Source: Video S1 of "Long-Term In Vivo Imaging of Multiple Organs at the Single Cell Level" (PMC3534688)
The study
The authors place pieces of adult, newborn or near-term fetal mouse organs in a small pouch under the skin of the ear flap (pinna) of living mice. They examine the grafts by histology, functional tests and imaging, to assess the ear as a site for following internal organs over time.

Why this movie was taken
It is part of the tests of heart grafts. Near-term fetal heart tissue from B6 CD45.1 mice was transplanted under the skin of the pinna of a genetically matched (syngeneic) mouse, and the ear was filmed 6 months later. It is a single colour view, 640 by 480 pixels, with no fluorescent marker mentioned; it looks like ordinary light passing through the ear, but the paper does not describe how it was filmed. There are no labels, clock or scale bar in the frames shown. Frame interval, scale and anaesthesia for this movie are not stated. The file has 503 frames.

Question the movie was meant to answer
What is the state of the transplanted heart tissue 6 months after grafting, and is there any sign of activity in it?

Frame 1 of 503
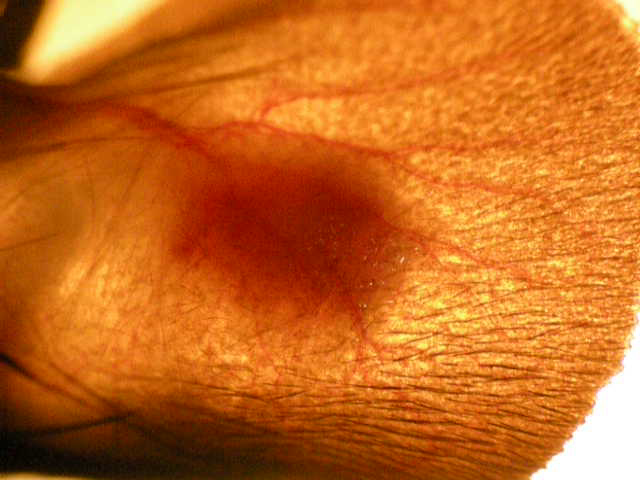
A piece of near-term fetal heart sits under the skin of this living mouse's ear, six months after grafting, as a compact mass that absorbs much of the light crossing the thin pinna. Hemoglobin, and probably myoglobin if muscle survives, would give it this deep tone, while the surrounding skin and cartilage let more light through. The host's vessels enter from the ear base, branch beside the graft and continue toward the ear margin. Several run up to or across its border, and finer branches emerge on its distal side, which fits a blood-supplied graft. One frame cannot show flow, or whether these vessels feed the graft or merely pass over it.

Fetal heart tissue can beat without nerves: pacemaker-like cells depolarize spontaneously, gap junctions pass the excitation on, and calcium release shortens the cardiomyocytes. Because donor and host are genetically matched, T cells should have little reason to reject it. The movie asks whether enough coupled muscle survives to contract together. A discrete, blood-rich mass persists in skin that looks intact around it, without obvious ulceration, so wholesale resorption seems unlikely. Beating remains untested: it should appear as rhythmic local deformation, distinguishable from breathing, which would shift the whole ear, and from host arterial pulsation.

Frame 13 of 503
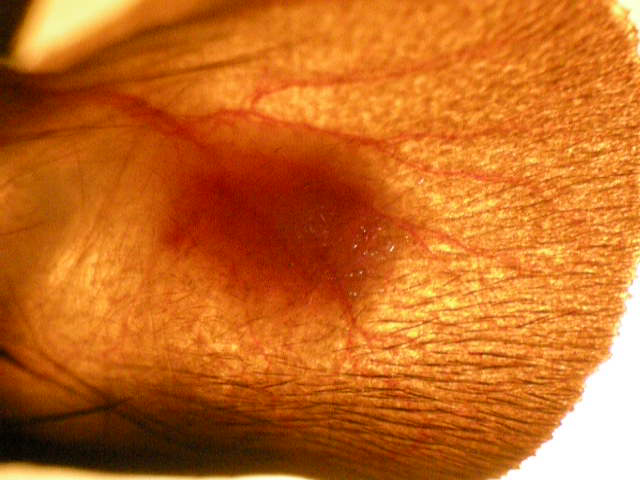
The graft appears to contract once here, while the living ear swings around it. Near frame 5 the graft's base-facing border draws inward by about 4% of the graft's length, its edge beside the large host vessel moves toward the opposite edge, and its middle lets about a tenth less light through. It is held for a frame or so and released by about frame 8. At the same moment the free ear margin and distal vessels are pulled toward the graft while the skin at the ear base hardly moves. Opposite sides converging is what coupled cardiomyocytes produce when they shorten together, gathering tissue into the light path. A host arterial pulse would push a border outward, and tilt would not bring both sides together.

The larger movement is different. By frame 9 graft, vessels and margin swing together toward the lower margin, then back by frame 13, the margin farther than the base, as a flexible pinna would if rocked by breathing or a head movement. One contraction shows living muscle is likely, but only repetition would make it a heartbeat.

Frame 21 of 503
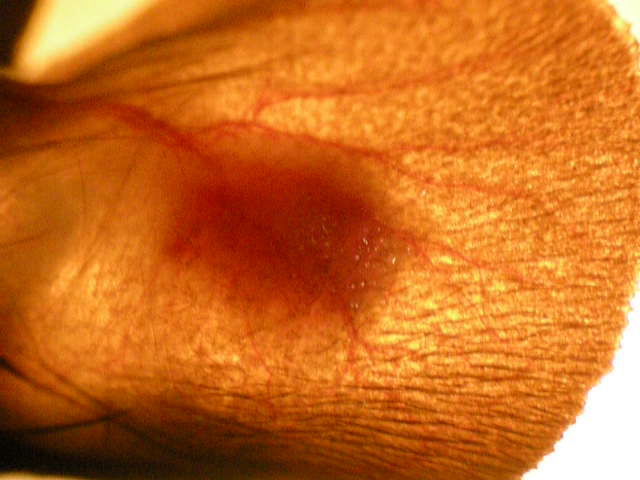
The mouse's ear moves again, and the graft rests within it. The pinna holds nearly still at first, then from about frame 17 swings back toward its lower margin through frame 21. Host vessels and the graft shift with it, and the skin and hairs at the ear base travel nearly as far as the free margin. That small gradient suggests the head is carrying most of the ear, perhaps with a breath, with only a little bending of the pinna.

The graft rides along without a second shortening. Its base-facing border keeps its relation to the neighbouring skin and to the distal vessels, and the mass stays equally dense, so a swing of this size does not by itself mimic the inward draw seen near frame 5. That strengthens contraction as the reading of the earlier event. Muscle resting between beats would look like this; fetal heart grafts under the kidney capsule beat at about 70 per minute (PMC3285614), far slower than a mouse's own heart. Without a known frame interval the pause cannot be converted to a rate.

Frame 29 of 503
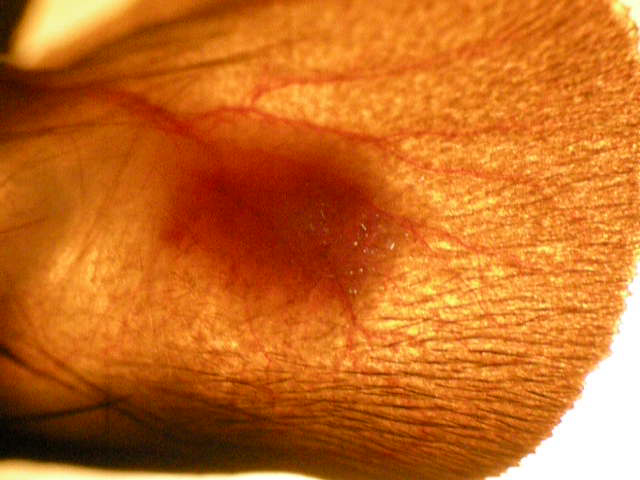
The mouse moves its whole ear again, and the graft stays at rest. The ear reaches its farthest point toward the lower margin near frame 23, then travels back through frame 29. Hairs and skin at the ear base, host vessels, graft and free margin cover similar distances, the margin slightly more, so a shift of the head or body, probably with breathing, explains this better than the pinna bending on a fixed base.

The graft's base-facing border stays with its neighbouring skin and keeps its distance from the distal vessels, so its muscle does not shorten. The mass stays equally dense, so no blood visibly drains from or fills it. The skin blurs briefly near frame 25 while the ear moves fastest, but the border does not draw in. The graft has now been quiet for more than 20 frames since the contraction near frame 5. If that was a heartbeat, the pacemaker driving it is slow or intermittent.

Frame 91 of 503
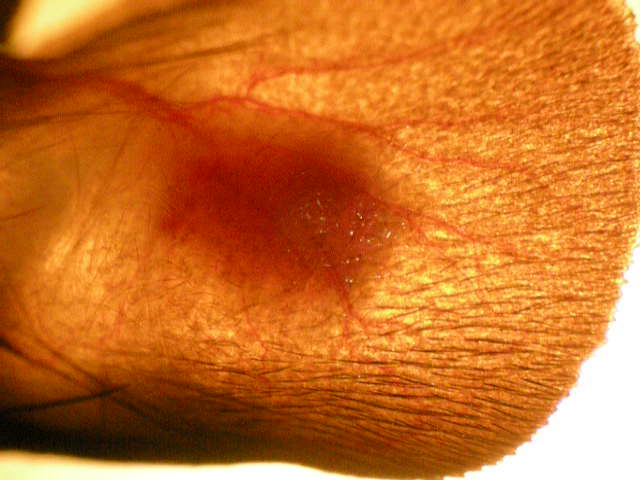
The graft contracts twice more in this interval, peaking at frames 31 and 83. Each time its base-facing border draws in toward the middle within one to two frames, its edge beside the large host vessel moves toward the opposite edge, and its middle lets about a tenth less light through; it then re-extends within about three frames. The distal ear and its margin are tugged toward the graft while the hairs at the ear base stay almost still. Shape, size and speed match the event near frame 5, so the same coupled cardiomyocytes are probably firing and shortening again. Gaps of 26 and 52 frames make this a beat that recurs, but not yet an even rhythm.

A separate movement continues around it. The whole ear, base hairs included, makes small excursions near frames 37, 53, 68 and 86, fairly evenly spaced, which fits breathing. None of these deforms the graft, and the beats fall at different points between them, so breathing is unlikely to cause the contractions. By frame 91 the ear has shifted away from its lower margin and the mass looks slightly paler, probably through a changed light path. Host vessels keep their calibre.

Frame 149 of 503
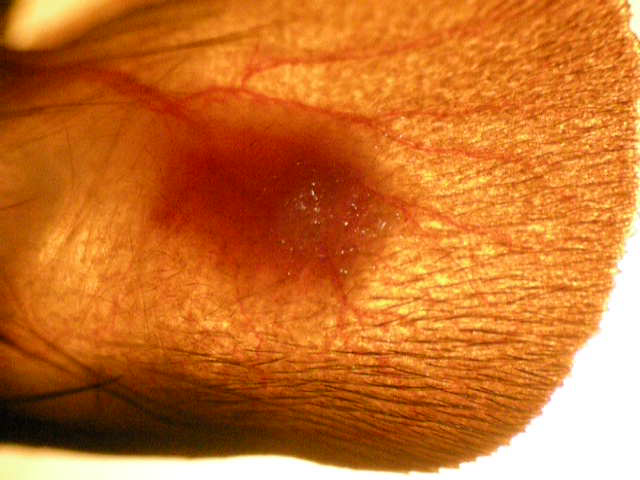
The graft rests through this whole interval, while the mouse's ear keeps up its small, evenly spaced excursions. These come near frames 104, 123 and 142, about 19 frames apart, and carry hairs, vessels, graft and margin together, which again fits breathing. Between frames 142 and 149 the ear then shifts as one piece, mainly away from its lower margin and only slightly toward its base, probably with a small head movement.

The graft's base-facing border and distal end keep their spacing in every frame, and its density shows none of the brief darkening that came with the contractions at 31 and 83. The border lies very slightly closer to its neighbouring skin at frame 149, by far less than a beat and in step with the shift, so skin stretch or tilt explains it. More than 60 frames have now passed since the last beat, longer than both earlier gaps. The pacemaker is therefore pausing, or impulses are failing to spread through the graft, rather than firing on an even clock. Host vessels keep their calibre.

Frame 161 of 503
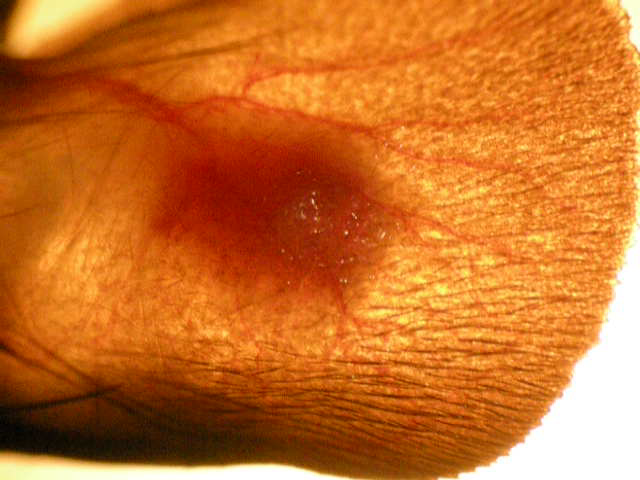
The graft remains in its long rest, and the living ear supplies all the movement. The ear keeps nearly still until about frame 157, then hairs at its base, host vessels, graft and lower margin all shift across the base-to-tip axis, toward the lower margin. They travel nearly equal distances, the distal ear slightly farther, which suggests the head carrying the whole pinna with a breath or small twitch. The spacing fits the recurring excursions seen since about frame 37.

The graft's base-facing border keeps its relation to neighbouring skin throughout, and the mass stays equally dense. A beat like those at frames 31 and 83 would last about five frames and would be obvious here, so the muscle did not fire in this stretch. The rest has now lasted almost 80 frames. The slightly closer border at frame 149 does not develop into a contraction-relaxation cycle, favouring tilt or stretched skin as its cause.

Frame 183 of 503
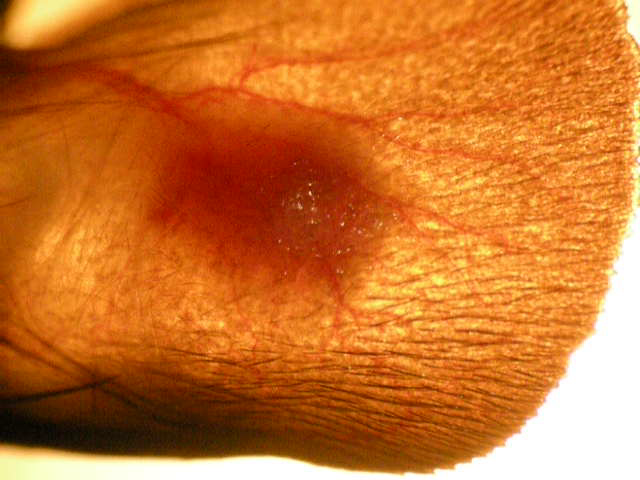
The graft breaks its long rest with one clear contraction, peaking at frame 174. Its base-facing border starts to draw in at 173, is farthest in at 174 and is back by about 177, while its edge beside the large host vessel moves toward the opposite edge and its middle lets about a tenth less light through. Distal vessels and the ear margin are pulled toward the graft, and the hairs at the ear base stay nearly in place. The size and speed match the beats at 31 and 83, although this one comes 91 frames after the last. A full-sized beat after so long a pause suggests that the muscle itself is sound and that impulse generation, or its spread through the graft, is what falters.

Around this beat the ear moves as a unit, finishing a shift across its base-to-tip axis by about frame 172, again probably with a breath. The mass ends slightly paler than before, especially along its distal edge. That change outlasts the beat and follows the ear's position, so altered tilt or light path explains it better than blood loss. The host vessels keep their calibre.

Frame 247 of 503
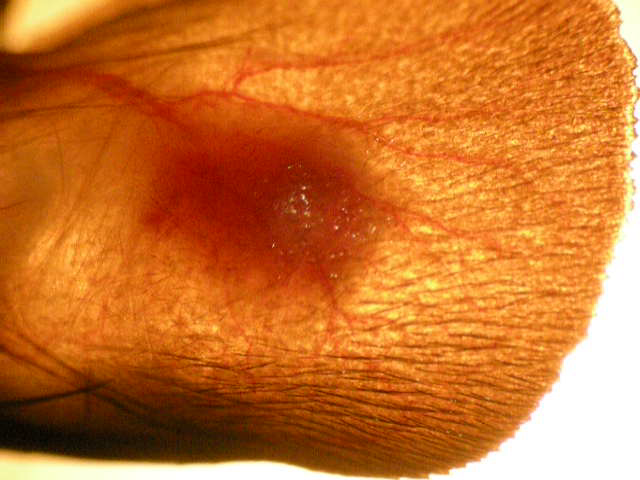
The graft beats once in this interval, peaking at frame 223. Its base-facing border draws in from frame 222, is farthest in at 223 and has mostly re-extended by 225, with its middle letting about a tenth less light through. The two sides of the graft converge as in the earlier beats, which whole-ear movement cannot do. It comes 49 frames after the beat at 174, about half the previous gap, so the rhythm stays irregular while the strength of each contraction stays the same.

The mouse's ear moves independently of this. It drifts toward its base from about frame 185 to 215, swings sharply toward its tip by about 221 and returns by about 226. Hairs at the ear base travel as far as the graft and distal vessels, so the head probably carries the whole pinna, with a breath or a small movement. This time the beat falls just after the swing. Stretch could have triggered it, since cardiomyocytes respond to deformation, but earlier beats came without such a swing, so coincidence is at least as likely. Host vessels stay filled and unchanged in calibre.

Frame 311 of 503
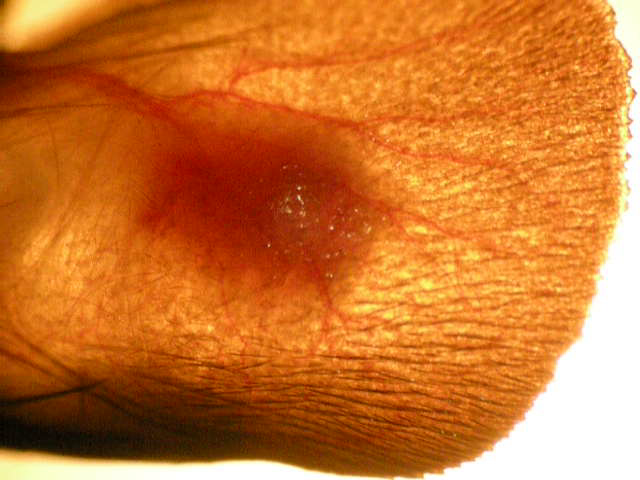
The graft beats once more near the end of this interval, peaking at frame 305, 82 frames after the beat at 223. Its base-facing border draws in from frame 304 and is almost back by 308. Its edge beside the large host vessel moves toward the opposite edge, and its middle lets about a tenth less light through. The distal vessels and margin are pulled toward the base at the same moment, more than the skin at the ear base, so the graft is pulling on the ear rather than being carried by it. Another full-sized contraction after a long pause fits muscle that is excited all together or not at all.

The ear also makes an excursion away from its base and toward the lower margin, reaching its peak near frames 271 to 272 and returning by about 279, with smaller ones near 285 and 302. Base hairs join in, so the head or body probably carries the pinna, as with breathing. The graft does not deform during these. By frame 311 the ear lies a little closer to the head and the mass is slightly paler, which favours a changed light path over blood loss.

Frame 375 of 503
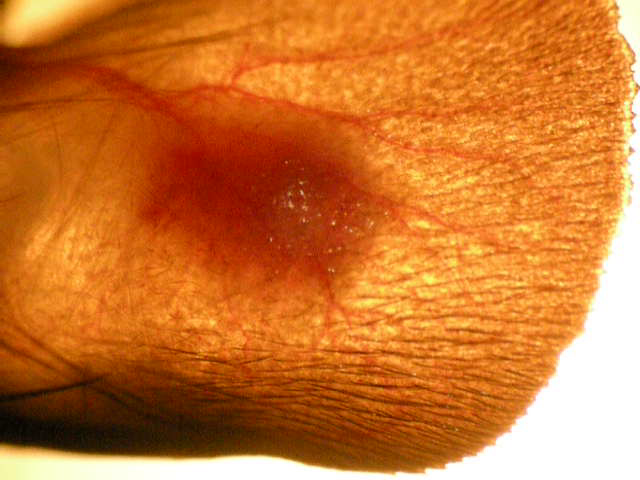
The graft beats twice here, at frames 328 and 370, 23 and 42 frames after the previous beats. In both, its base-facing border draws in over one to two frames and re-extends over about three, its two long edges converge, and its middle lets about a tenth less light through. The gap of 23 frames is the shortest so far, yet the contraction at 328 is as large as those after long pauses. Cardiomyocytes therefore have time to recover between even the closest beats, and the variation lies in when the graft fires.

The ear keeps its small excursions, near frames 320, 339 and 359, then shifts slightly away from its lower margin by about frame 364. Hairs, graft and vessel branches move together, so the head probably carries the pinna, with breaths and a small postural change. The two beats fall at different points between excursions, so breathing does not appear to pace them. The graft's border beside the large host vessel looks slightly paler and more diffuse from about frame 343; tilt or focus is likelier than blood loss, because the host vessels stay filled.

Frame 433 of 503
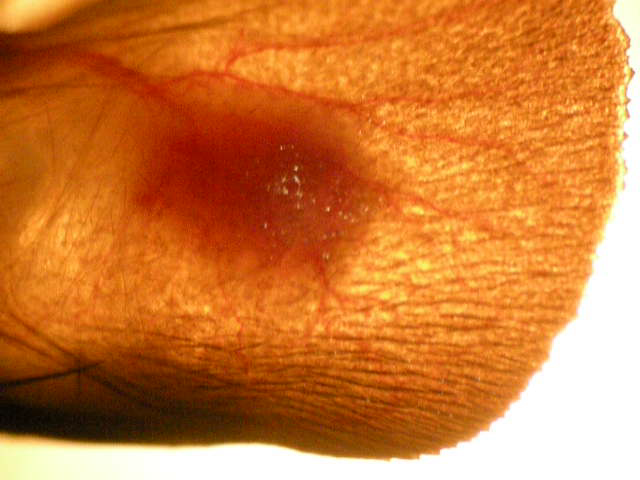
The graft contracts once in this interval, peaking at frame 402, 32 frames after the beat at 370. Its base-facing border begins to draw in at 401 and has re-extended by about 405. The two long edges converge and its middle lets about a tenth less light through, as in every earlier beat. The uniform size suggests that the same mass of coupled muscle fires each time. This beat falls shortly after one of the small ear excursions, near 399, but others fell midway between them, so breathing does not set the timing.

From about frame 422 the mouse shifts its whole ear away from the lower margin and slightly toward the base. Crossing hairs, host vessel fork, graft and margin travel similar distances, so the head is probably carrying the pinna. The mass darkens for a few frames near 425 and then becomes paler, but its base-facing border does not draw in, so this follows the ear's changing position and is not a beat. The graft and nearby vessels look softer at frame 433, probably because the ear left the focal plane. The host vessels stay filled.

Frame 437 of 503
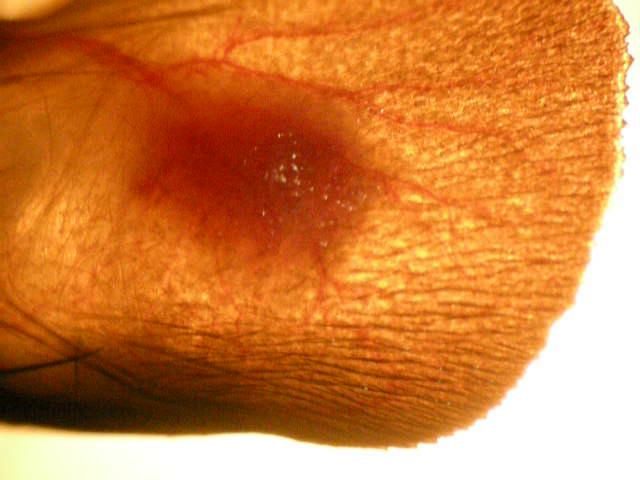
The mouse continues the whole-ear shift that was under way at frame 433, moving the ear further in the same direction, away from the lower margin. Crossing hairs at the ear base, host vessels, graft and lower margin advance together in small steps, without reversing. Because the hairs at the base travel about as far as the graft, the head is probably carrying the pinna, through a breath or a slow postural change, and not muscle in the graft pulling on its surroundings.

These views are consecutive, so a contraction lasting a few frames should not be missed here. The graft's base-facing tip and distal end keep roughly the same spacing, and the mass shows no brief thickening or darkening. A strong beat is therefore unlikely in this short window, although it could fall in the pause of a slow rhythm. The nearby vessels look somewhat crisper again and remain filled, which supports focus as the cause of the softness at frame 433.

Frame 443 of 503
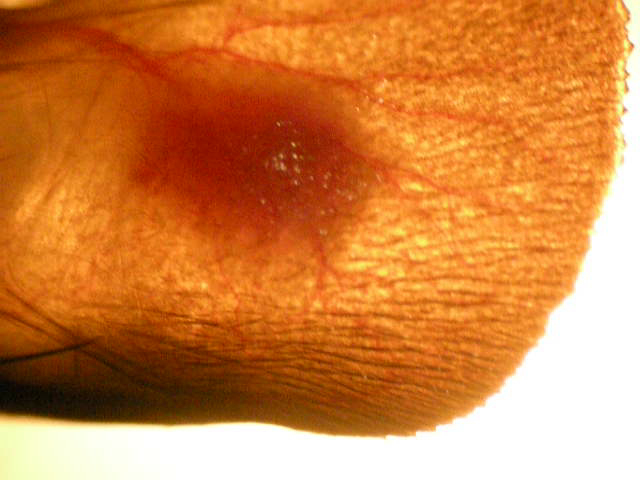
The mouse carries its ear still further in the direction of the previous frames, away from the lower margin, now in a stepwise way: quick movement to about frame 440, a near standstill to 442, then another small step by 443. Crossing hairs at the ear base, host vessels, graft and lower margin keep this same timing and travel broadly similar distances. The driver is therefore probably still the head or body, through a breath or a posture change; a contracting graft pulls mainly on the tissue around it, as it did at frame 402.

The graft is between beats. Its base-facing tip and distal end keep their spacing through the standstill and the steps, without drawing together and relaxing. Skin creases sharpen near frame 441 and blur again by 443, so the pinna is probably moving in depth too. That makes the slightly softer and paler graft border weak evidence of blood loss. The pause since the last beat, about 40 frames, is well within the range this graft has shown.

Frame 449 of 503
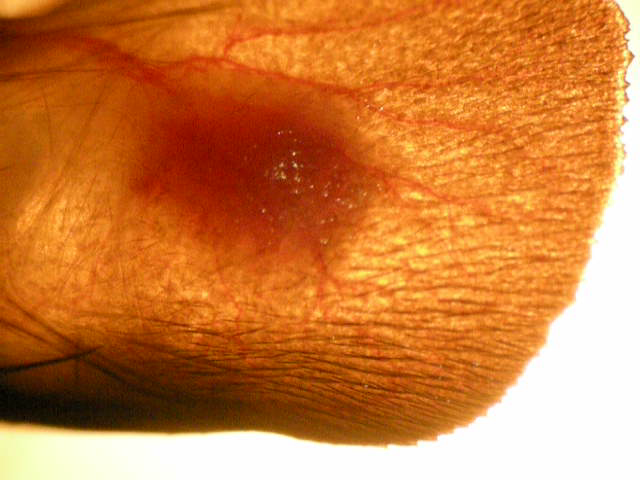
The mouse's ear now reverses, giving back part of the shift of the preceding frames: it moves toward its lower margin, nearly still until about frame 445, then in small steps through 449. Crossing hairs at the ear base, host vessels, graft and lower margin share this direction and timing and travel almost equal distances. A return stroke favours a brief head movement over the slow postural change considered at frame 437, with the head carrying the whole pinna and little bending of the ear itself.

The graft is carried along without shortening. Its base-facing tip and distal end keep their spacing both in the early standstill and during the move, and the mass does not thicken or darken in a beat-like cycle. Vessels and skin creases look sharper by frame 449, which supports movement in depth as the cause of the recent softness. The vessels remain filled, consistent with a perfused graft whose muscle is resting between its irregular beats.

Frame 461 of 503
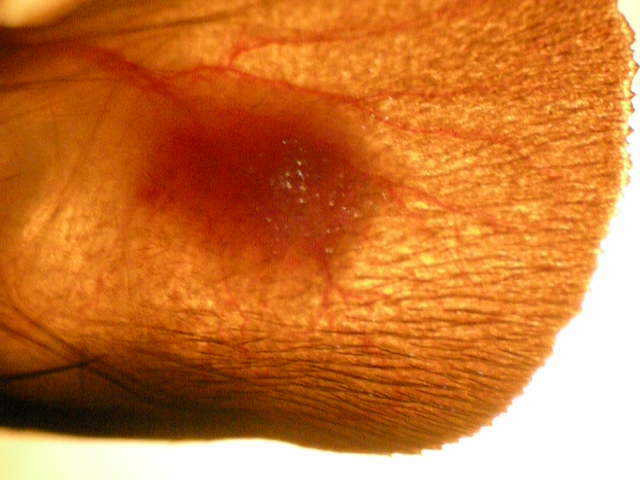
The mouse's ear keeps returning toward its lower margin, creeping a little to about frame 453, nearly resting until 459, then stepping further and slightly away from the base by 461. Crossing hairs at the ear base, host vessels, graft and lower margin travel similar distances, so the head probably still carries the pinna. The step at 461 comes about 20 frames after a small one near 441, so it may be the next of the recurring, breath-like excursions.

The graft stays at rest through both the quiet and the step. It may look more compact beside the large host vessel at frame 461, but its base-facing border, its distal end and its edge along that vessel keep their relative positions, unlike in a beat, when opposite sides converge. The whole ear has also dimmed slightly since frame 449, surrounding skin as much as the graft, so the darker look is a lighting change and not blood filling or thickening muscle. Nearly 60 frames have passed since the beat at 402, a pause within the graft's earlier range.

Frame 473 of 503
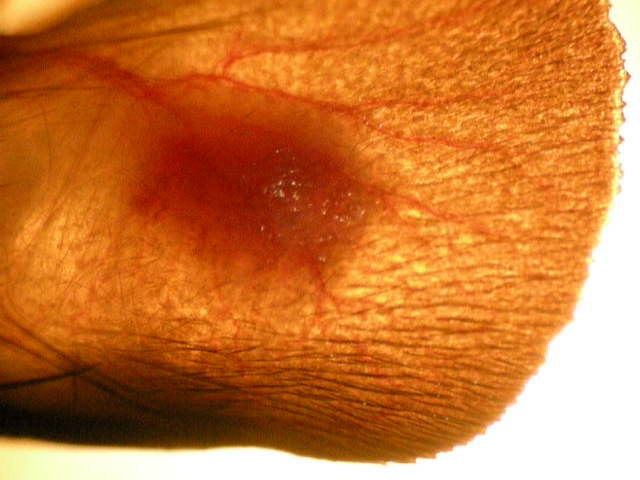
The graft beats again, peaking at frame 470, 68 frames after the beat at 402. Its base-facing border draws in from frame 469, is farthest in at 470 and is back by about 473, while its two long edges converge and its middle lets about a tenth less light through. The contraction has the same size, place and speed as the earlier ones, even though the ear has since moved through a large arc and partly back. That argues strongly for muscle in the graft as the source, because tilt and focus differ from earlier beats while the deformation does not.

Around the beat the mouse's ear reaches the end of an excursion near frames 462 to 463, then drifts toward its base and toward its lower margin. Crossing hairs, host vessel fork, graft and margin move by similar amounts, so the head still probably carries the pinna. By frame 473 the graft has returned to its resting outline, and the vessels beside it remain filled, so no lasting loss of blood follows the beat.

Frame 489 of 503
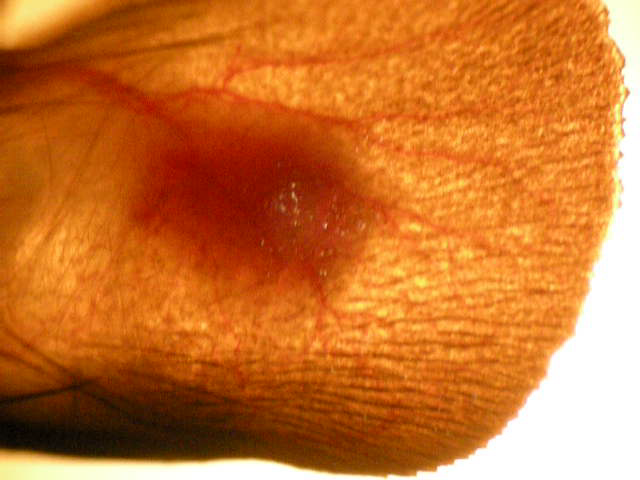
The graft rests after its beat at 470, while the mouse's ear creeps and then shifts. The ear moves slowly toward the lower margin, with one more small excursion away from its base near frame 484, then travels quickly toward the lower margin from about 487 to 489. Crossing hairs at the ear base, host vessels, graft and lower margin all join in, so the head probably carries the pinna again, with a breath or small movement. Skin creases and hairs blur in the same step, so the ear is also moving in depth.

The graft's base-facing tip and distal end keep their spacing throughout, and its border does not draw in and re-extend, so no beat occurs here. The mass becomes only slightly denser by frame 489, far less than in a contraction, and the vessels beside it keep their position relative to it. A gradual change in the light path as the ear moves explains this better than cardiomyocytes shortening. The host vessels stay filled around a graft that is alive but between beats.

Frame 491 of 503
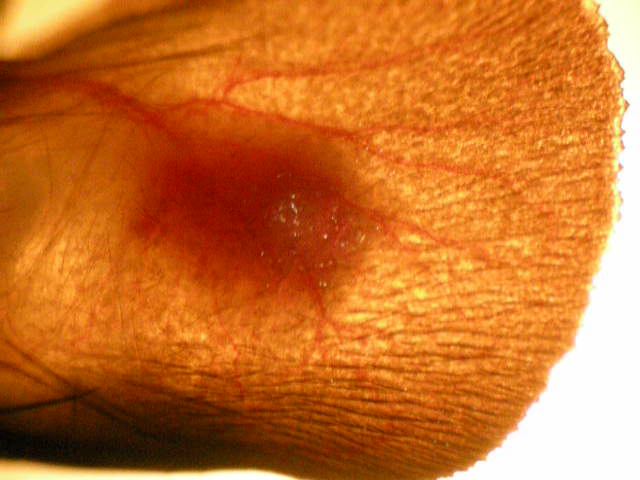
The mouse keeps moving its ear toward the lower margin, extending the shift that began by frame 489, and the graft is again carried passively. Crossing hairs at the ear base, host vessels and graft all advance through frames 490 and 491 without reversing, the base hairs only slightly less than the tissue farther out. The head is therefore probably still moving the pinna, with a breath or small twitch.

The graft's base-facing tip and distal end move the same way and keep their spacing, so its muscle does not shorten. The mass grows very slightly denser across both frames, even as skin creases and vessels sharpen again at 491. In the beats the middle darkened by about a tenth within two frames and then cleared; this small one-way change has neither the size nor the return, so it follows the ear's position. The host vessels stay filled, and the graft is about 20 frames into its pause.

